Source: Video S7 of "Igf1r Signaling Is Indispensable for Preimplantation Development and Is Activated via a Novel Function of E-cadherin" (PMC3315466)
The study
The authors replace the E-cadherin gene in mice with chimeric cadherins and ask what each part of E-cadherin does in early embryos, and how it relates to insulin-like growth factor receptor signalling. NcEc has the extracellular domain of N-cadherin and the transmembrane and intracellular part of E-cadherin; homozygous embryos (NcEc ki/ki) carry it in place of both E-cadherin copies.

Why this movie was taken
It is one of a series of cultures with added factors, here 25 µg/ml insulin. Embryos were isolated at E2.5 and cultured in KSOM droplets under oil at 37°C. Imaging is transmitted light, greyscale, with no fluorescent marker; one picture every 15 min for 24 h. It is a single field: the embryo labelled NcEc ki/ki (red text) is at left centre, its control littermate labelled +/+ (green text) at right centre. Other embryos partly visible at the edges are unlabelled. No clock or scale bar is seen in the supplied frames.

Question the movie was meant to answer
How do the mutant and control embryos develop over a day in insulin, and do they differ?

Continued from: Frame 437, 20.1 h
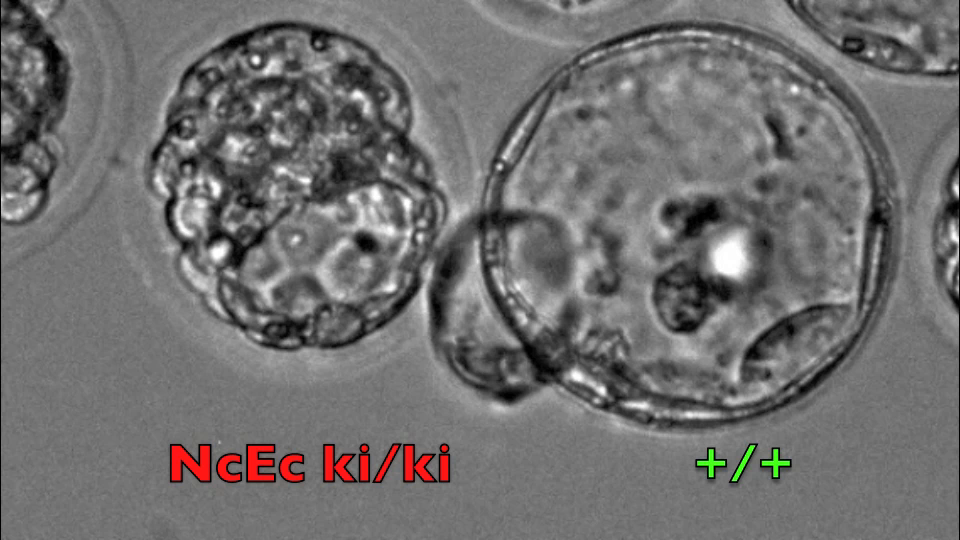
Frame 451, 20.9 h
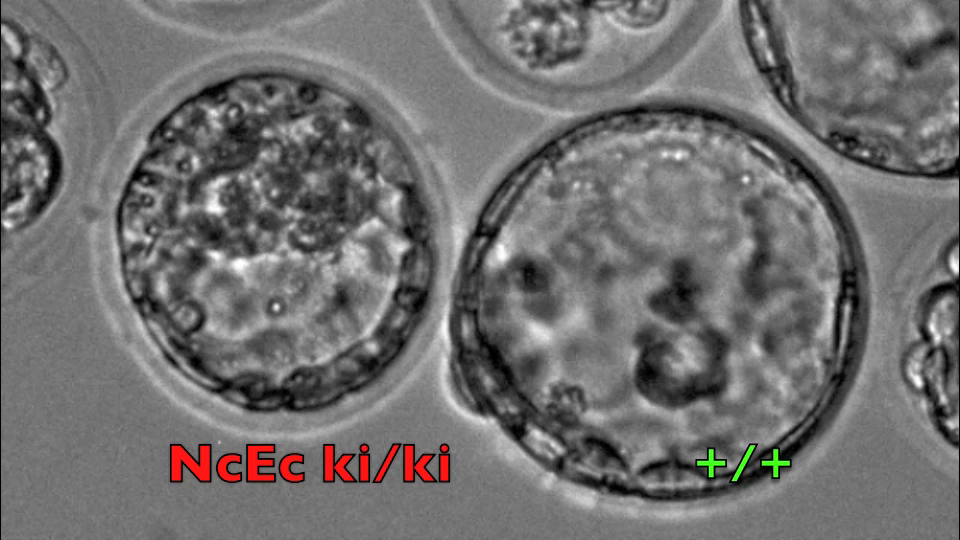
The NcEc ki/ki embryo is now inflating as a whole, so its outer cells are sealing well enough for pumped fluid to raise pressure, not just to rearrange space inside. Mean diameter grows by about 6 to 7%, roughly a fifth more volume if spherical. The lobed margin smooths by 20.8 h and is nearly circular at 20.9 h, as outer cells are pulled into a thinner, continuous layer. The granular core forms a broad cap opposite the blastocoel, probably inner cell mass, and the gap beneath the zona narrows. The zona remains thick, so there is still no sign of hatching.

The +/+ blastocyst stays sealed and barely changes in size. Its hatching vesicle widens modestly by 20.8 h; a shift in position and focus then hides most of it, so retraction cannot be claimed. One domed wall cell at 20.2 h appears as two adjacent domes at 20.4 h, gone by 20.8 h: possibly a trophectoderm division and respreading, though a focal change could look similar.

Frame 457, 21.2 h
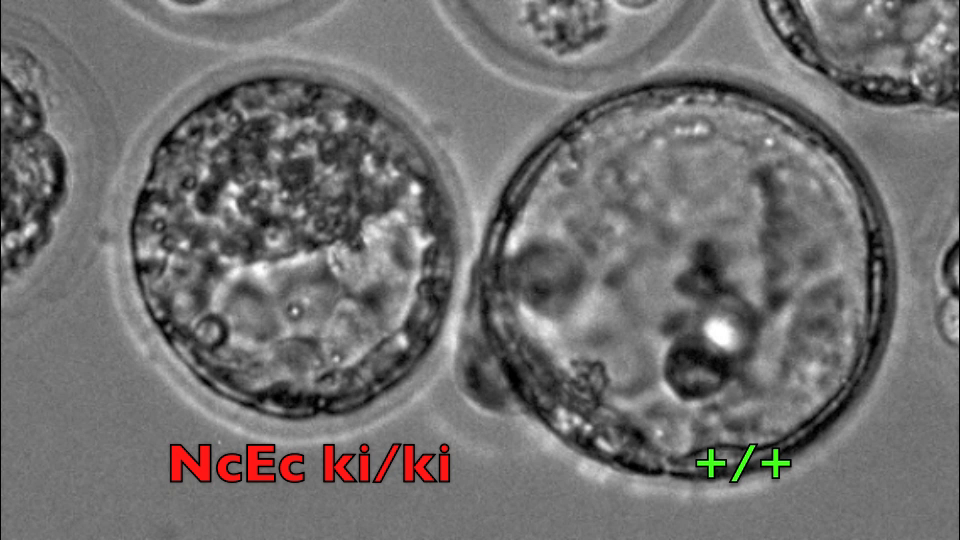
The NcEc ki/ki trophectoderm keeps its seal and holds the pressure it has built. The embryo stays round and gains only about 1% in mean diameter, which is within measuring error, so filling may have slowed. The wall does not buckle, and the granular cap, probably inner cell mass, keeps a sharp border with the blastocoel. Rounded-to-polygonal outlines across the cavity are clearer, supporting the reading that they are mural cells seen face-on in a joined sheet. The zona stays thick and unbreached.

The +/+ blastocyst also holds its volume. The hatching vesicle shows again beside the main body as a rounded, dark-edged lobe, so its near-disappearance at 20.9 h was probably a matter of view, not retraction. The embryo has shifted, so growth of the vesicle cannot be judged. A dark round body and an adjacent bright one replace the earlier ring; they could be rounded cells or fragments, but with focus changing, no division or death can be claimed.

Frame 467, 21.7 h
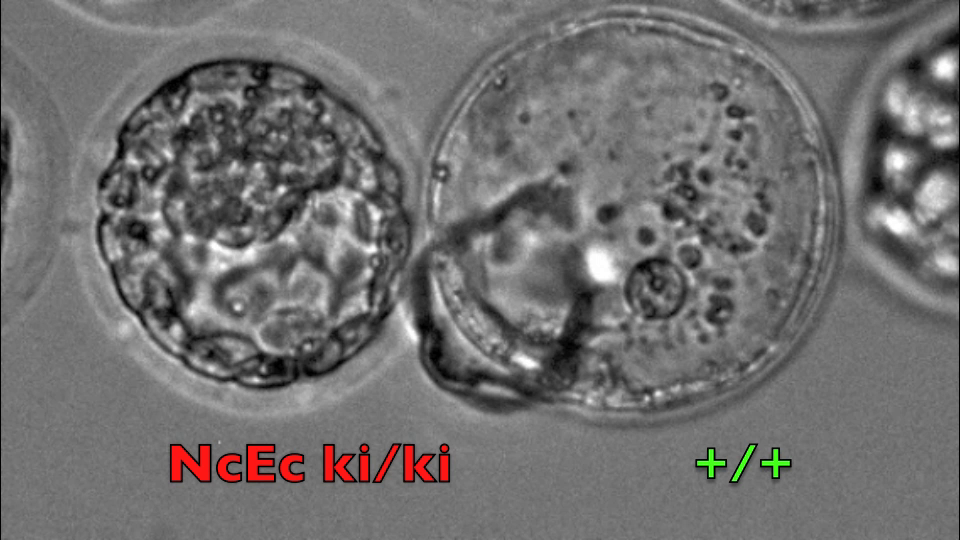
The NcEc ki/ki trophectoderm probably gives up a little of its pressure, with a small leak outrunning the pumping. The embryo is almost unchanged at 21.5 h, then by 21.7 h is about 4% narrower, roughly a tenth less volume if spherical. Its smooth margin turns scalloped as outer cells bulge singly, and the gap beneath the zona widens. The blastocoel stays open, so this is mild relaxation, not a collapse like that at 16.3 h. Focus also shifts and could exaggerate it. The inner granular cells now stand out as a compact, rounded mass inside a distinct outer layer, strengthening their reading as inner cell mass.

The +/+ blastocyst keeps its main body full while hatching continues. The herniated trophectoderm lobe enlarges by 21.5 h, and at 21.7 h a broad, dark-edged vesicle, some 40% of the embryo's width, overlaps the main body; how much is new growth is uncertain. The dark body sharpens into a round, granular profile, favouring a small cell or fragment over a cavity structure.

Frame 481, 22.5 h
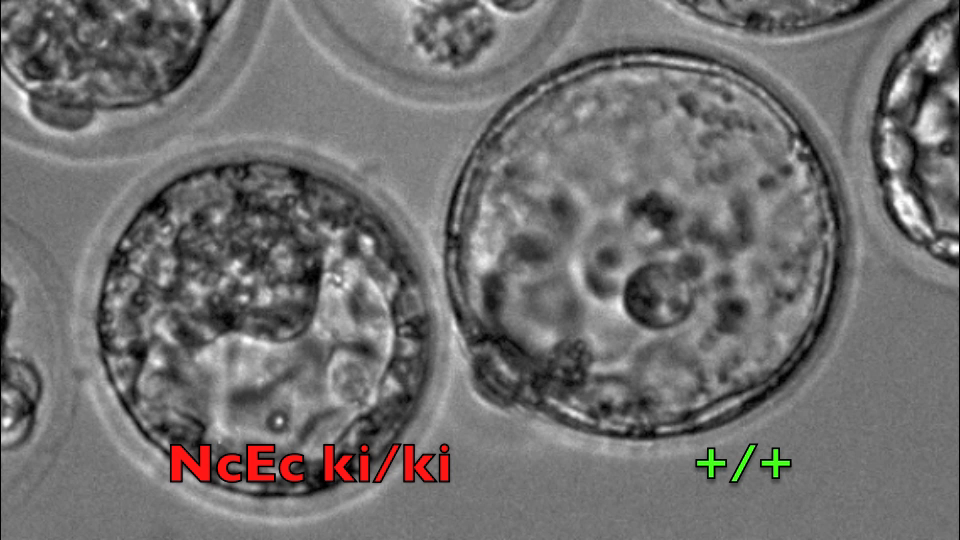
The NcEc ki/ki trophectoderm recovers from its brief relaxation and pumps the blastocoel fuller than before, so the small leak at 21.7 h was quickly resealed. The scalloped margin is already smooth by 22.0 h, and by 22.5 h the embryo is about 5% wider on average, roughly a sixth more volume if spherical. Its outer cells are drawn into an almost circular layer, and the gap beneath the zona shrinks to a narrow rim. The probable inner cell mass remains a compact, sharply bordered cap. NcEc junctions can therefore hold renewed pressure, many hours later than +/+, and the zona is still intact.

The +/+ blastocyst keeps its main body taut and nearly unchanged. Its herniated vesicle persists to 22.4 h, but at 22.5 h only a small, dark, crumpled lump marks the breach. The trophectoderm lobe may have deflated, but the embryos and focus have shifted, and a similar disappearance at 20.9 h proved temporary.

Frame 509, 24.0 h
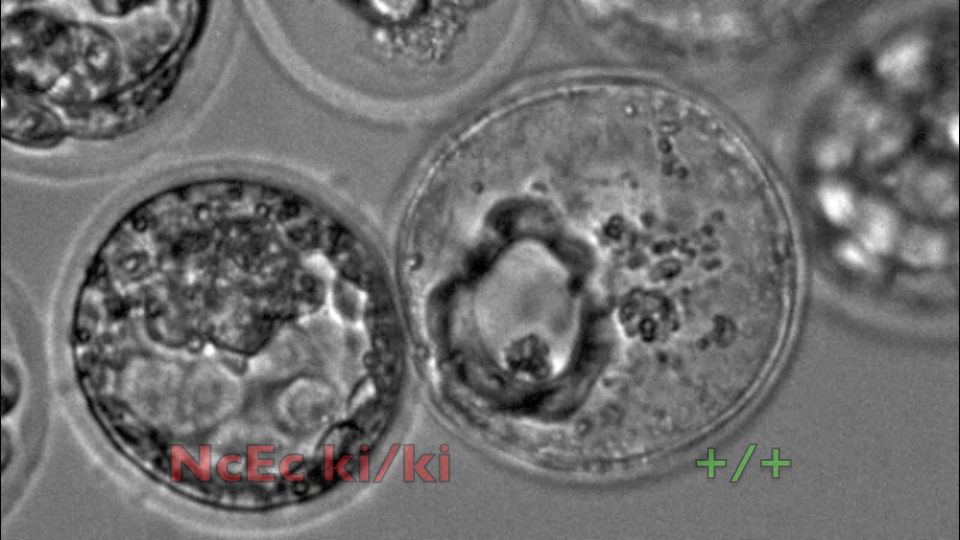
The +/+ blastocyst is still hatching at the end of the day, and its herniated trophectoderm has not been lost. A dark-edged vesicle reappears beside the breach at 22.8 h, broadens until about 23.5 h, and then lies over the main body at some 40% of its width. As this happens the lump outside the wall moves inward and the main wall blurs while the vesicle sharpens, so rolling of the embryo and a shift of the focal plane probably explain most of the change, although some refilling is possible. The crumpled lump at 22.5 h was therefore not a lasting deflation. The vesicle's thick, lobed rim suggests several contracted cells, while the main body stays full.

The NcEc ki/ki trophectoderm holds its blastocoel and size without another leak. The probable inner cell mass looks broader with a more irregular edge, through spreading or a changed focal plane. NcEc adhesion in insulin thus ends with a sealed but unhatched blastocyst, which cavitated at least 12 h after +/+. Without an untreated mutant here, the rescue cannot be credited to insulin.

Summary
A mouse blastocyst forms when outer cells adhere, polarise and become trophectoderm, a sealed epithelium. In other work, ion pumps draw water across it while tight junctions hold the fluid in.

The +/+ embryo was probably cavitating at 0 h and clearly so by 3.1 h. Its blastocoel grew in cycles, with rapid losses between 3.3 and 3.6 h and between 12.4 and 12.7 h, each followed by hours of refilling. Pressure flattened the wall cells and thinned the zona. From about 18.6 h a trophectoderm lobe appeared to push through the zona, and hatching was incomplete at 24.0 h; the lobe's apparent size rose and fell with focus, so its growth cannot be timed.

The NcEc ki/ki cells stayed attached and kept rearranging, without a visible cavity, until clear pockets enlarged by 15.3 h. This fluid was largely lost at 16.0–16.3 h. Refilling was halting until a larger blastocoel formed by 20.1 h and the whole embryo inflated by 20.9 h. After slight relaxation at 21.7 h, it ended round, with a probable inner cell mass and an intact zona.

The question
Both embryos form blastocysts in insulin, but the mutant does so much later and expands less. At 9.8 h +/+ is a wide blastocyst, whereas NcEc ki/ki is a lobed mass. At 17.5 h the mutant holds only irregular pockets. By 20.9 h and 24.0 h it has a cavity, a joined outer layer and a probable inner cell mass, while +/+ is larger and apparently hatching. The movie therefore answers the comparison clearly for this pair, but only partly as a general question: there is one embryo of each genotype. No untreated mutant is shown here. In the study's Video S2 an untreated NcEc embryo, filmed from an earlier stage, never cavitates and its outer cells round up while its littermate becomes a blastocyst; in Video S6 one given Igf1 does cavitate. This fits a rescue by insulin, but these are single, separately filmed embryos. The movie does not show trophectoderm identity or cell survival.

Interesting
1. Mutant fluid retention improves stepwise: pockets, collapse, stalled refilling, then lasting inflation with one small leak. NcEc junctions may seal slowly. I am confident of the sequence, but less so of the cause, because weak pumping would also limit filling. ZO-1 and Na+/K+-ATPase staining, with dextran entry measured over time, could separate these.

2. The +/+ embryo loses about two-fifths, then over half, of its volume within about 15 min and refills over hours, twice, with a rounded wall cell seen before the first loss. Dividing trophectoderm cells may briefly open the seal. The collapses are clear; the link to mitosis is a guess. Imaging labelled chromatin and junctions at one-minute intervals could test it.

3. Mutant cells adhere and move for some 15 h before cavitating. Late polarisation could explain this, as could too few trophectoderm cells surviving. The delay is clear, but either cause is speculative. Time-matched staining for apical aPKC, CDX2 and cleaved caspase-3, with and without insulin or an IGF1R inhibitor, could distinguish them.

